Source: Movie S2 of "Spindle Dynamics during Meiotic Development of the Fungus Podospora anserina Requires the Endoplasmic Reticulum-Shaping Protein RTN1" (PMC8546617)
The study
The authors tag and delete the fungus's three genes of the reticulon and Yop1 families (RTN1, YOP1, YOP2), whose products are thought to bend ER membrane, and examine ER organisation, hyphal growth and sexual development.

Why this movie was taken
YOP2 had not been characterised before, so the authors first looked at where it is in living cells. The strain carries YOP2 fused at its C terminus to GFP at its own chromosomal locus; no growth or developmental defects were seen in tagged strains. A leading hypha of a colony grown about 24 h on agarose medium is filmed by live confocal microscopy at 27°C. Top panel: YOP2-GFP (green). Bottom panel: the same field in bright field, both channels captured simultaneously. In the first frame the hyphal tip is at the left. The clock is in minutes:seconds and runs from 0 to 11:28; 278 frames, so about 2.5 s apart. Scale bar 5 µm.

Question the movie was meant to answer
Where is YOP2-GFP in a growing hypha, and how does its distribution behave over time and along the hypha?

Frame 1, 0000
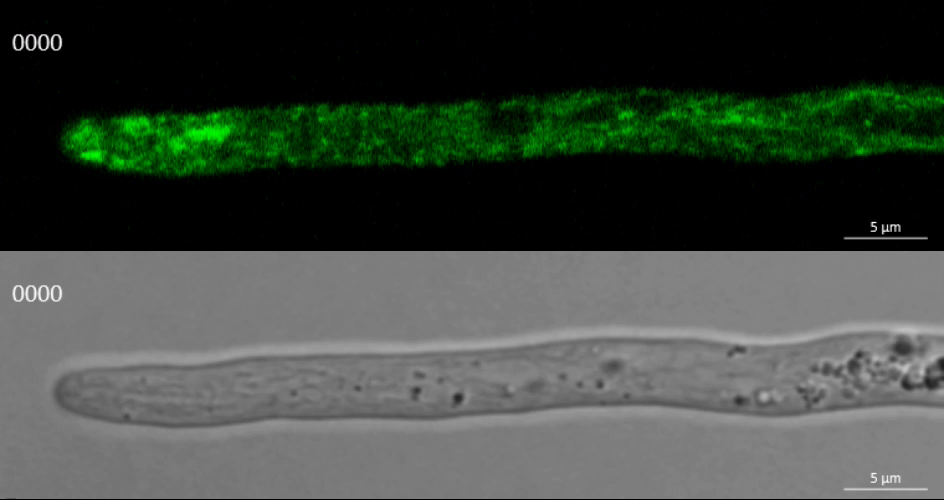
A leading hypha of *Podospora* grows only at its apex, where secretory vesicles delivered along the cytoskeleton add membrane and wall material. The ER behind and within that apex supplies proteins and lipids. Reticulon and Yop1 family proteins are thought to wedge hairpins into the cytosolic leaflet of the ER, which favours tubules and sheet edges. YOP2-GFP, made from its own locus, therefore reports where this uncharacterised member sits and whether its distribution is fixed or remodelled as the tip advances.

At the start, YOP2 is present along the whole visible 50 µm or so, right up into the apical dome, but it is not uniform. The last 10 µm or so holds the brightest patches, one beside the apical dome and an elongated one about 8-10 µm back, probably locally dense ER membrane, although accumulation of YOP2 within the membrane would look the same. Behind this the signal is finer and dimmer, and farther back it forms strands along the growth axis, around unlabelled spaces that may be nuclei or vacuoles. Bright field shows a tapered, intact tip with faint lengthwise threads, possibly mitochondria, and granules or vacuoles crowded in the older region. One frame cannot show whether the hypha is extending or the patches last.

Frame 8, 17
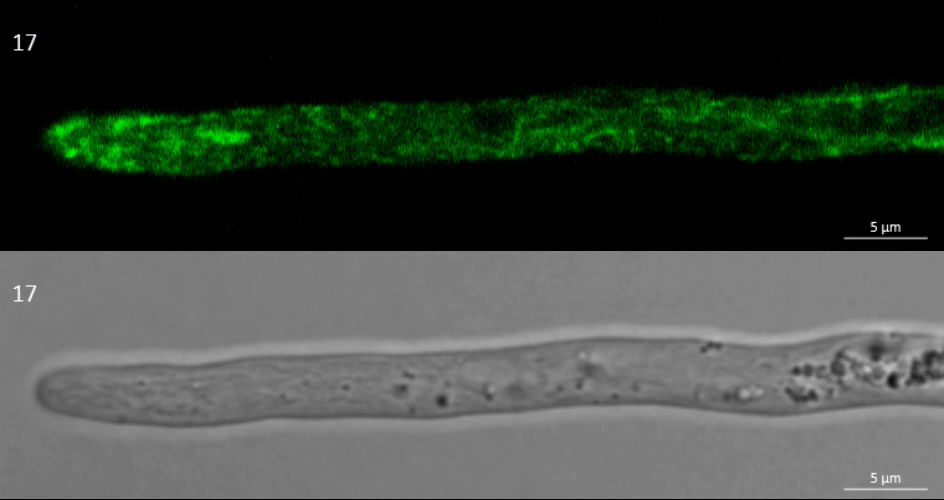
The hypha is growing: its apex advances about 1 µm in 17 s, roughly 3.5 µm/min, while the older wall contours stay put, so new surface is being added at the tip. Several dark granules behind the apex also move forward by about 1 µm or more, consistent with bulk cytoplasmic flow, motor transport or both.

YOP2 keeps its apical enrichment as the dome advances, but the membrane carrying it is rearranged within seconds. The patch beside the dome breaks up by about 9-14 s, and several smaller foci now line the dome. The elongated patch lasts throughout but changes shape and does not follow the granules: it shifts slightly rearward, so its distance from the apex grows from about 9 to 11 µm. That ER may be tethered or moved separately, though a single optical section cannot exclude membrane turning through focus. Farther back, the strands change pattern but keep their lengthwise orientation, suggesting a mobile network.

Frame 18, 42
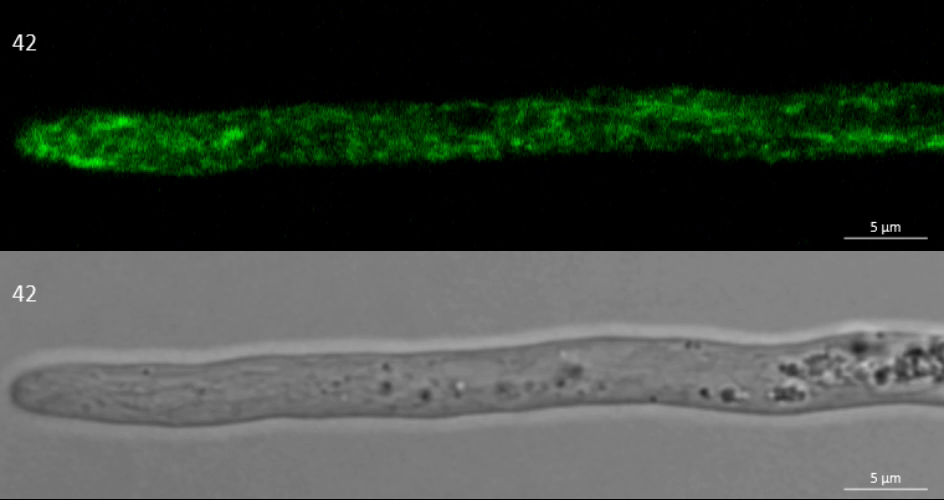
The hypha keeps extending steadily, adding about 1.6 µm in 25 s (nearly 4 µm/min), and YOP2-bearing ER is replenished or carried forward into the new apex. Two bright patches on opposite flanks remain about 4.5-6 µm behind the advancing apex. They change shape so much that they could be the same membrane travelling forward or ER repeatedly gathering at that distance; the smaller foci in the dome also keep reshuffling.

The elongated patch behaves differently: it stays almost fixed relative to the older wall while shrinking to a compact, dimmer spot, so the apex is now about 13 µm ahead of it. This favours a transient, locally held ER domain over a permanent part of the apical zone, although loss of focus could contribute to its fading.

Granules farther back advance only about 1 µm, slower than the tip, and an unlabelled gap among the strands, possibly a nucleus, seems to drift forward with them. ER near the apex is thus not simply carried with bulk cytoplasm.

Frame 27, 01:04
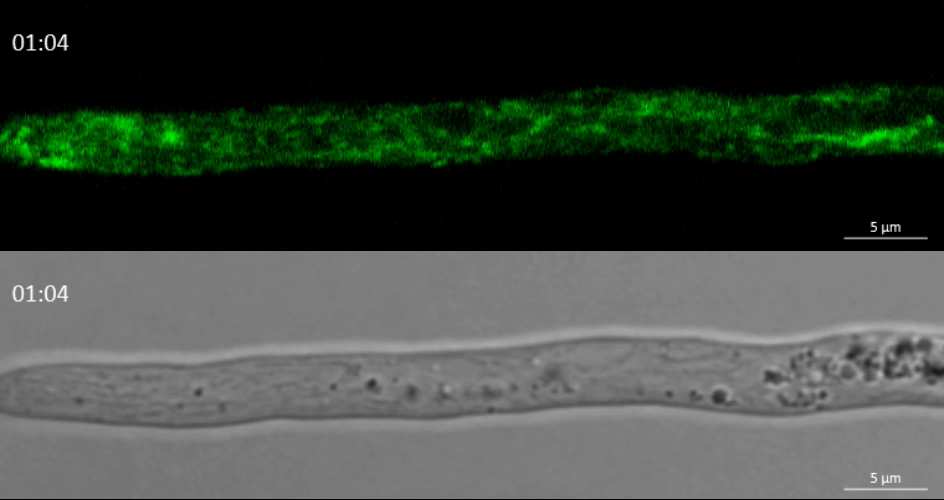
The hypha is still extending, and its subapical ER domains form and dissolve rather than ride along with the tip. The old elongated patch fades by about 49-54 s. Meanwhile a YOP2-rich focus gathers about 3 µm ahead of it, about 10 µm behind the apex, and stays nearly fixed relative to the wall. The rear limit of the YOP2-rich zone therefore jumps forward by almost 4 µm, having stayed put for the first 40 s or so while the tip advanced. The first patch was seen at a similar distance, so ER may gather repeatedly in this zone, though two cases are few and membrane entering the optical section could mimic assembly.

The two flanking patches, which I had treated as a pair, now part: one advances over 1.5 µm, roughly with the tip, while the other stays put and spreads. Local tethering or transport probably acts on each separately, since granules mostly creep forward only about 0.8 µm.

In the older region, a lengthwise YOP2 strand beside the granule cluster brightens, perhaps ER bundling, so strong signal is not exclusively apical. The apex itself has been out of view since about 00:54, so growth can no longer be measured directly.

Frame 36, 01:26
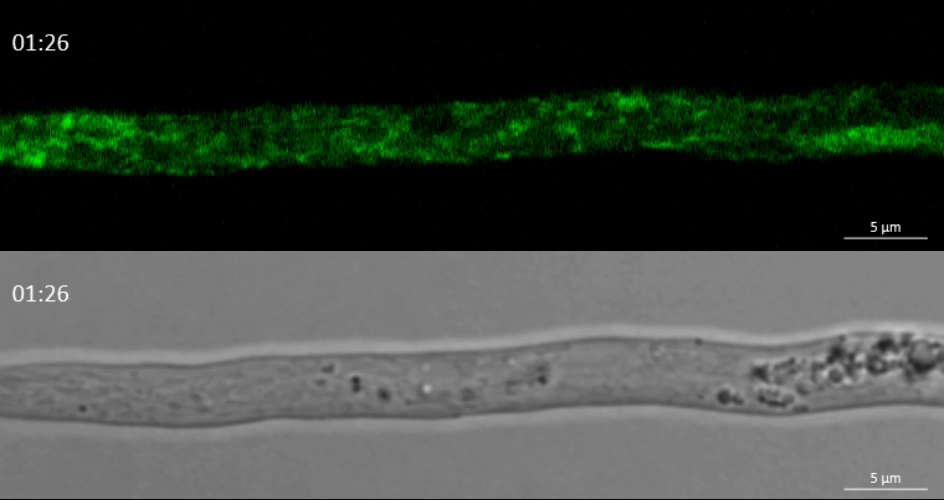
The second subapical ER domain now repeats the course of the first. The YOP2-rich focus holds its place against the wall for about 20 s, then fades almost into the background network by 01:26. The apex has left view, so its distance is now only an estimate, but a held-then-dispersed focus has happened twice, which supports transient local gathering of ER; rotation out of the optical section could still contribute. Nearer the tip, YOP2 stays enriched. The patch on one flank reshapes and shifts forward about 1.3 µm, close to the earlier tip speed, while the opposite flank's patch spreads in place.

In the older region, the sharp strand beside the granule cluster broadens into a diffuse band, probably a loosening bundle or a sheet turning into view.

Granules do not move as one: some advance 1-1.7 µm, one near the tip stays put, and a large one ahead of the cluster edges forward, then back. Individual transport or tethering must therefore add to any bulk flow. The unlabelled gap, possibly a nucleus, drifts forward about 1.4 µm.

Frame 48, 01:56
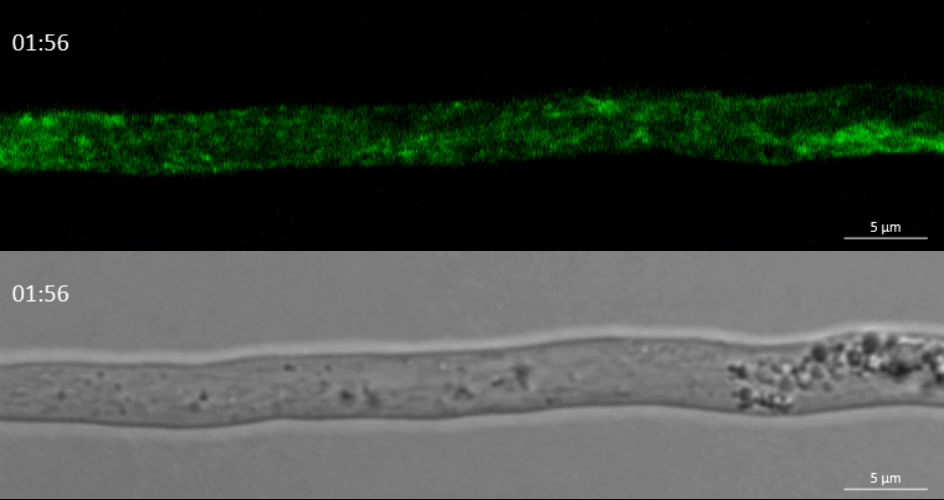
The apical YOP2 domain seems to travel with the tip while its membrane is continually replaced. Its rear edge retreats toward the out-of-view apex by about 2 µm, roughly what continued growth at the earlier rate would require. One flank's patch, which had been spreading in place, holds for about 10 s, then moves forward and has left the field by 01:56. A faint focus on the opposite flank stays almost fixed from 01:41, perhaps a third held domain, about 9-10 µm behind the extrapolated apex.

In the older region, the band narrows into strands by 01:36-01:51, then broadens again, so my "loosening" is better read as reversible reshaping. It occupies the side beside the granule cluster, where signal is weak; these probable vacuoles may crowd ER into the remaining cytoplasm.

One subapical granule stays put while a refractile particle farther back advances over 2 µm, overtaking slower neighbours. The cluster's front barely moves, arguing against uniform bulk flow.

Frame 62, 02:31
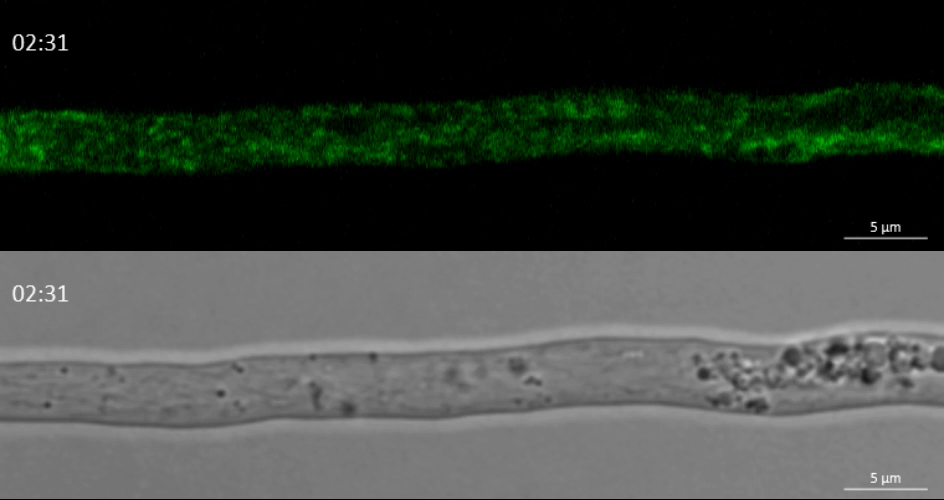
The vacuole-like cluster now follows the growing tip in bursts. Its front, which had barely moved, advances about 2.2 µm. Most of that comes between 02:01 and 02:19 at roughly 4 µm/min, near the tip's earlier speed, before it slows. Its earlier pause was therefore a phase, not evidence of lasting immobility. Flow alone still cannot explain traffic, because one granule nearer the tip stays put and another drifts back about 1 µm.

The YOP2-rich ER beside the cluster extends forward with it. The band splits into two dense blocks by about 02:14, then redraws into thinner strands around small unlabelled holes that roughly match the lower vacuoles. This supports ER being squeezed around vacuoles and possibly dragged or pushed with them. Just ahead of the cluster, a strand near the opposite wall stays nearly in place before fragmenting into patches, so neighbouring ER is held differently.

The apical domain's brightest membrane keeps receding toward the unseen tip, leaving finer network behind; the third held focus is no longer distinct. Slight overall dimming could include bleaching.

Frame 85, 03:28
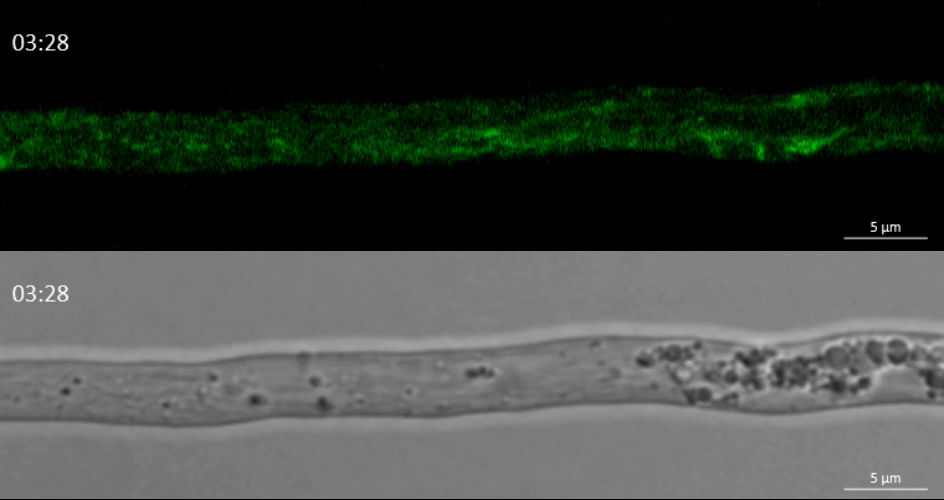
The vacuole-like cluster is now keeping close pace with the tip's earlier speed. Its front advances about 3.4 µm in 57 s (3.6 µm/min), nearly continuously, so the bursts I described can give way to sustained transport. The larger round vacuoles behind cover only about 2.6 µm, so the cluster stretches out, and a granule pair ahead advances over 2 µm before stalling at about 03:18. Bulk flow with uneven drag or motor pulling would fit.

Beside the cluster, YOP2-rich ER condenses by 02:41, holds its place until about 02:58, then shifts forward about 1.5 µm while thinning into a slanted strand. That strand ends near the front of a smooth, granule-free compartment, perhaps a large vacuole or nucleus, suggesting ER draped around it.

The apical bright membrane has almost left view. The fine network behind it is giving way to lengthwise strands, which now reach about 12 µm or more ahead of the cluster: ER organisation seems to follow distance from the moving tip, not a fixed place in the hypha.

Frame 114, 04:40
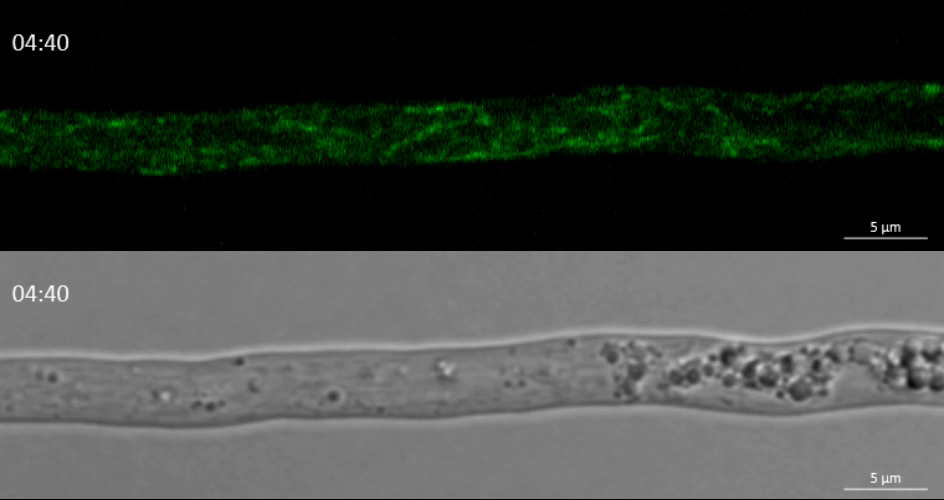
The older-type, lengthwise YOP2 network is spreading toward the tip faster than growth explains. The tipward limit of the strands moves forward by roughly 10 µm, from about 12-15 µm to about 20 µm ahead of the vacuole-like cluster, while continued growth at the earlier rate would add only about 4-5 µm. My earlier link to distance from the tip is therefore incomplete: local bundling or stretching of ER probably contributes, as dense patches seen from 03:53 to 04:16 give way to thinner, partly slanted threads. A slight focus change may also have made cortical strands clearer.

The cluster nearly halts: its front stands still from about 03:48 to 04:18, and the larger vacuoles behind almost do, before all move off again at over 3 µm/min. Dense ER beside the cluster shifts forward by 03:41, holds until about 04:16, then loosens, so this ER and the vacuoles stop and restart together. A shared pause in flow, or a common tether, would fit.

A few granules closer to the tip keep moving during the halt, while another stays put for a minute, so individual transport and local tethering persist within any flow.

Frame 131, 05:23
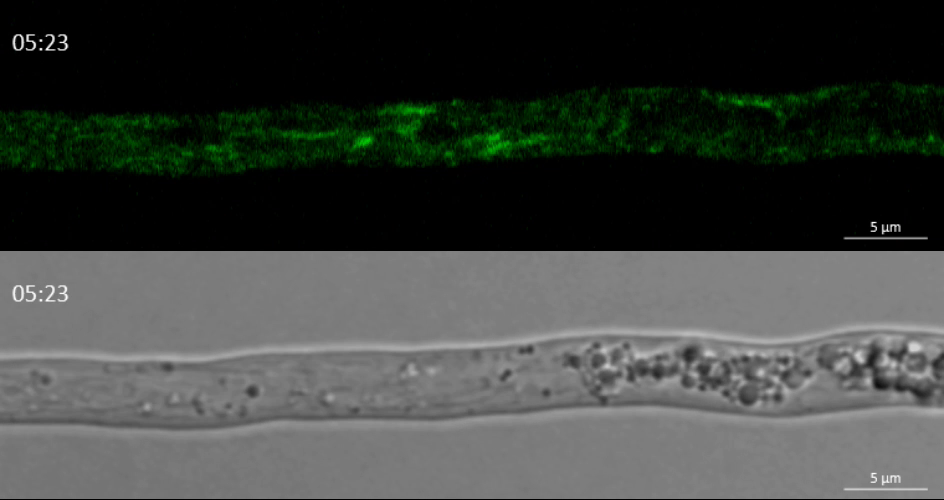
The ER ahead of the vacuole-like cluster is gathering from thin, crossing strands into a few dense, YOP2-rich bundles. An elongated bundle brightens near one wall by 05:03, and another is clear on the opposite side by 05:08. Both persist to 05:23, some 5-11 µm ahead of the cluster, and the first stays nearly fixed while the cluster creeps forward, so held ER domains are not confined to the zone just behind the apex. Toward the tip, strands give way to a finer, grainier network. The spread of lengthwise strands I described was therefore at least partly reversible, although membrane turning through the optical section could contribute.

The cluster's front advances about 2 µm, but its larger vacuoles cover about 3 µm, mostly after 04:55, so the stretched cluster is closing up. Beside it, YOP2 forms a strand along one wall that hooks inward near the cluster's rear, consistent with ER squeezed around the vacuoles.

A refractile particle ahead moves, pauses and moves again, while a nearby granule advances steadily before stalling by about 05:08, again suggesting intermittent transport or tethering.

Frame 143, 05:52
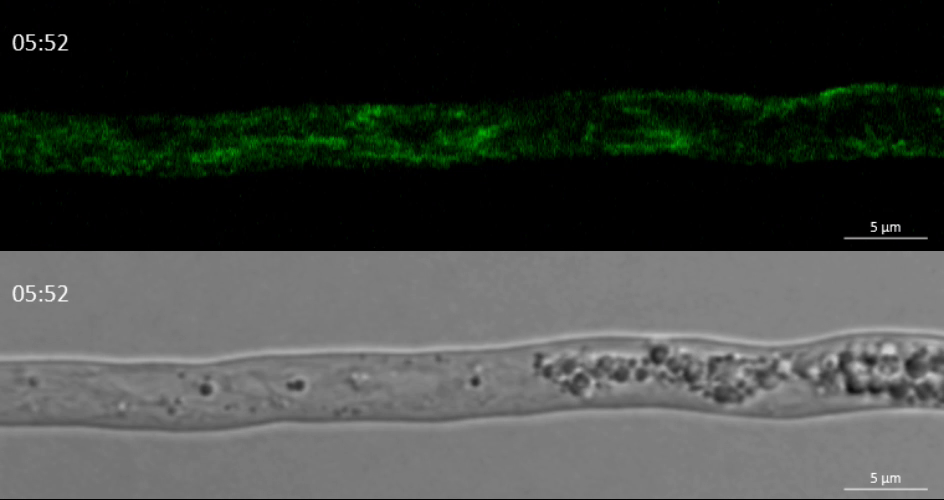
The dense ER bundles ahead of the vacuole-like cluster are loosening again while the cluster closes on them. The YOP2-rich bundle near one wall holds until about 05:38, then breaks into weaker foci. The opposite one compacts by 05:43 and spreads into a slanted patch. It shifts less than 1 µm, so the cluster's front, advancing about 1.8 µm (back near the tip's earlier speed), narrows the gap. This again suggests locally held ER that can disperse.

Between these bundles, YOP2 outlines a rounded unlabelled space, clearest around 05:38-05:43, which drifts forward about 1 µm. No vacuole is obvious there in bright field, so it may be a nucleus.

Beside the cluster, ER gathers from about 05:43 on the vacuole-poor side, just ahead of a large vacuole. Farther back it forms a wall-hugging strand over the rear vacuoles, supporting exclusion by crowded vacuoles.

One dark granule travels steadily at over 5 µm/min, outpacing the cluster, while another stalls and then resumes, favouring individual transport beyond bulk flow.

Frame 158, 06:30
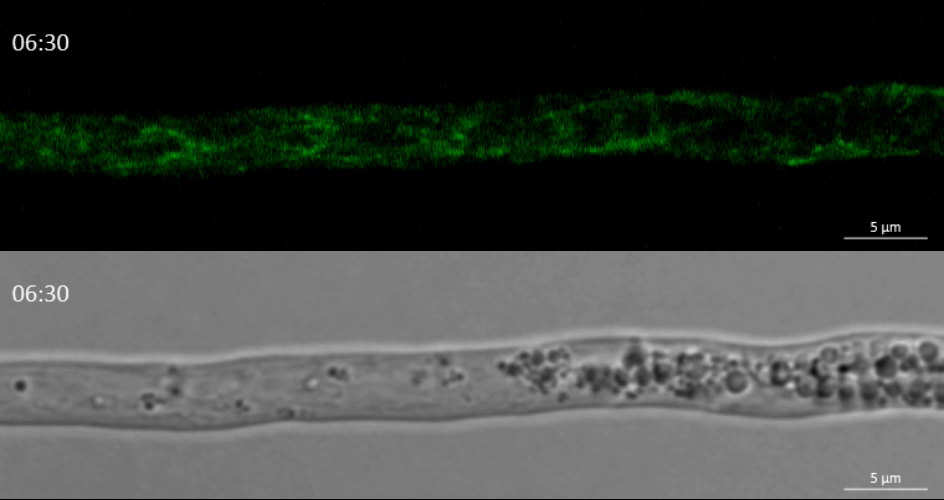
The vacuole-like cluster is still being carried toward the tip, now almost as a block. Its front advances about 2 µm, mostly before 06:22, and vacuoles in its middle and in the rear group each cover about 1.8 µm (just under 3 µm/min), as expected if one flow carries them all. The clearer gap ahead of the rear group becomes less distinct as more vacuoles show within it, not because the rear catches up. The granule nearest the tip hardly moves, while another advances about 2 µm, so tethering persists.

YOP2-rich ER beside the cluster redraws from a block into a longer strand along the vacuole-poor side; its rear end moves about as far as the adjacent vacuoles. Behind it, the bright strand on one wall fades while another forms along the opposite wall by about 06:12, so wall-hugging ER can switch sides as vacuoles shift.

Ahead, the slanted patch tightens into a focus by 06:05, held as the cluster approaches, then disperses. By 06:30 YOP2 forms arcs around several rounded spaces, possibly nuclei, though a loose tubular mesh could look similar.

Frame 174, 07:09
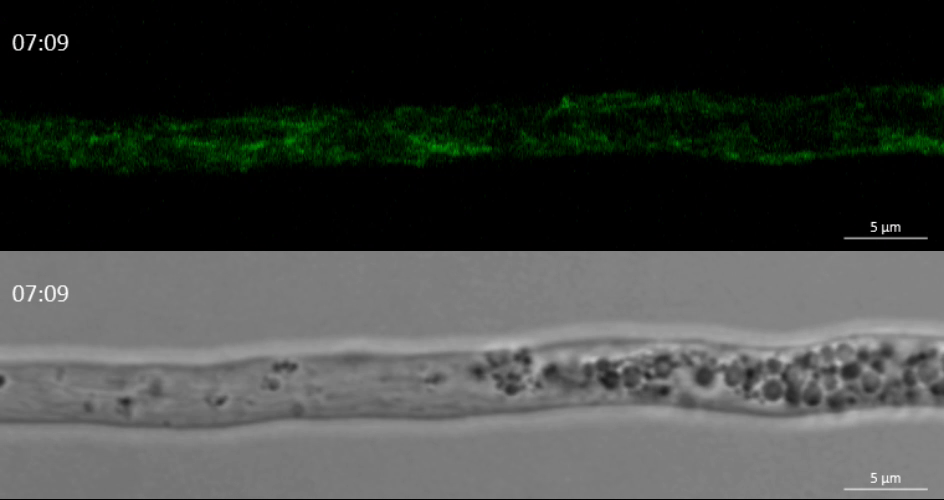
The vacuole-like cluster keeps creeping tipward as a unit. Its front, the largest clear vacuole and the rear group each advance about 1.8-1.9 µm in 39 s (just under 3 µm/min), so their spacing hardly changes, and shared bulk flow explains the movement better than separate pulling. Vacuoles farther back look more crowded, but the focal plane shifts after about 06:32, so this need not be packing.

YOP2-rich ER beside the cluster reorganises with it. The long strand on the previously vacuole-poor side weakens by about 06:42-06:50, while a thinner one follows the opposite wall, where dark vacuoles had touched it at 06:30. This fits ER occupying whatever cytoplasm the vacuoles leave free, though the new focal plane could also have brought that strand into view.

Ahead, the arcs do not last as closed rings, which weakens my suggestion that they outlined nuclei. Instead, a dense focus forms by 06:50 and stays almost in place until the cluster's front reaches it, stretching into a wall-side band. A second patch farther ahead holds until about 06:57, then loosens into lengthwise strands.

A granule pair travels about 3 µm (near 5 µm/min). The formerly stalled granule nearest the tip jumps almost 1 µm around 06:37-06:42, then slows, so its tethering was temporary.

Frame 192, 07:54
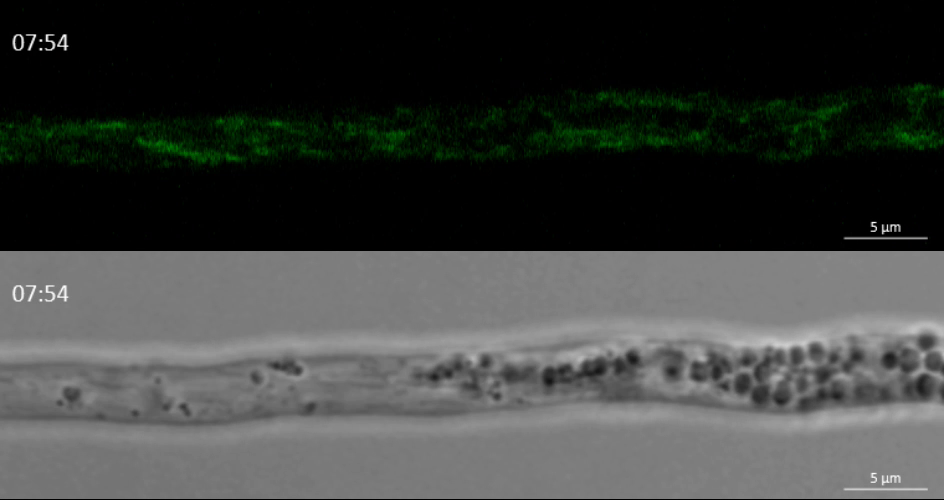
The vacuole-like cluster keeps advancing steadily and begins to stretch. Its leading dark vacuoles cover about 2.4 µm in 45 s (just over 3 µm/min), a little faster at the start, while those in the rear group cover about 1.8 µm. The pace stays below the earlier tip speed, so growth-linked bulk flow could account for it, with motor pulling or lower drag on the smaller leading bodies adding the difference. A small granule ahead nearly stalls until the cluster approaches it.

As the leading group draws out into a row nearer one wall, YOP2-rich bands lie on both sides of it, the stronger in the newly vacuole-poor cytoplasm. This again suggests that ER fills the space vacuoles leave. The labelled outline of the hypha narrows during this interval, so the optical section has probably moved off its middle, and part of the dimming is not loss of ER.

Ahead, the wall-side ER band holds until about 07:24, then fades. Farther tipward, YOP2 gathers into a block by 07:32-07:39, then within about 15 s gives way to a slanted strand about 6 µm long. ER may be pulled out along the cytoskeleton, though membrane turning into focus could look similar. Nearby granules advance 2-3 µm, while a group close to one wall hardly shifts.

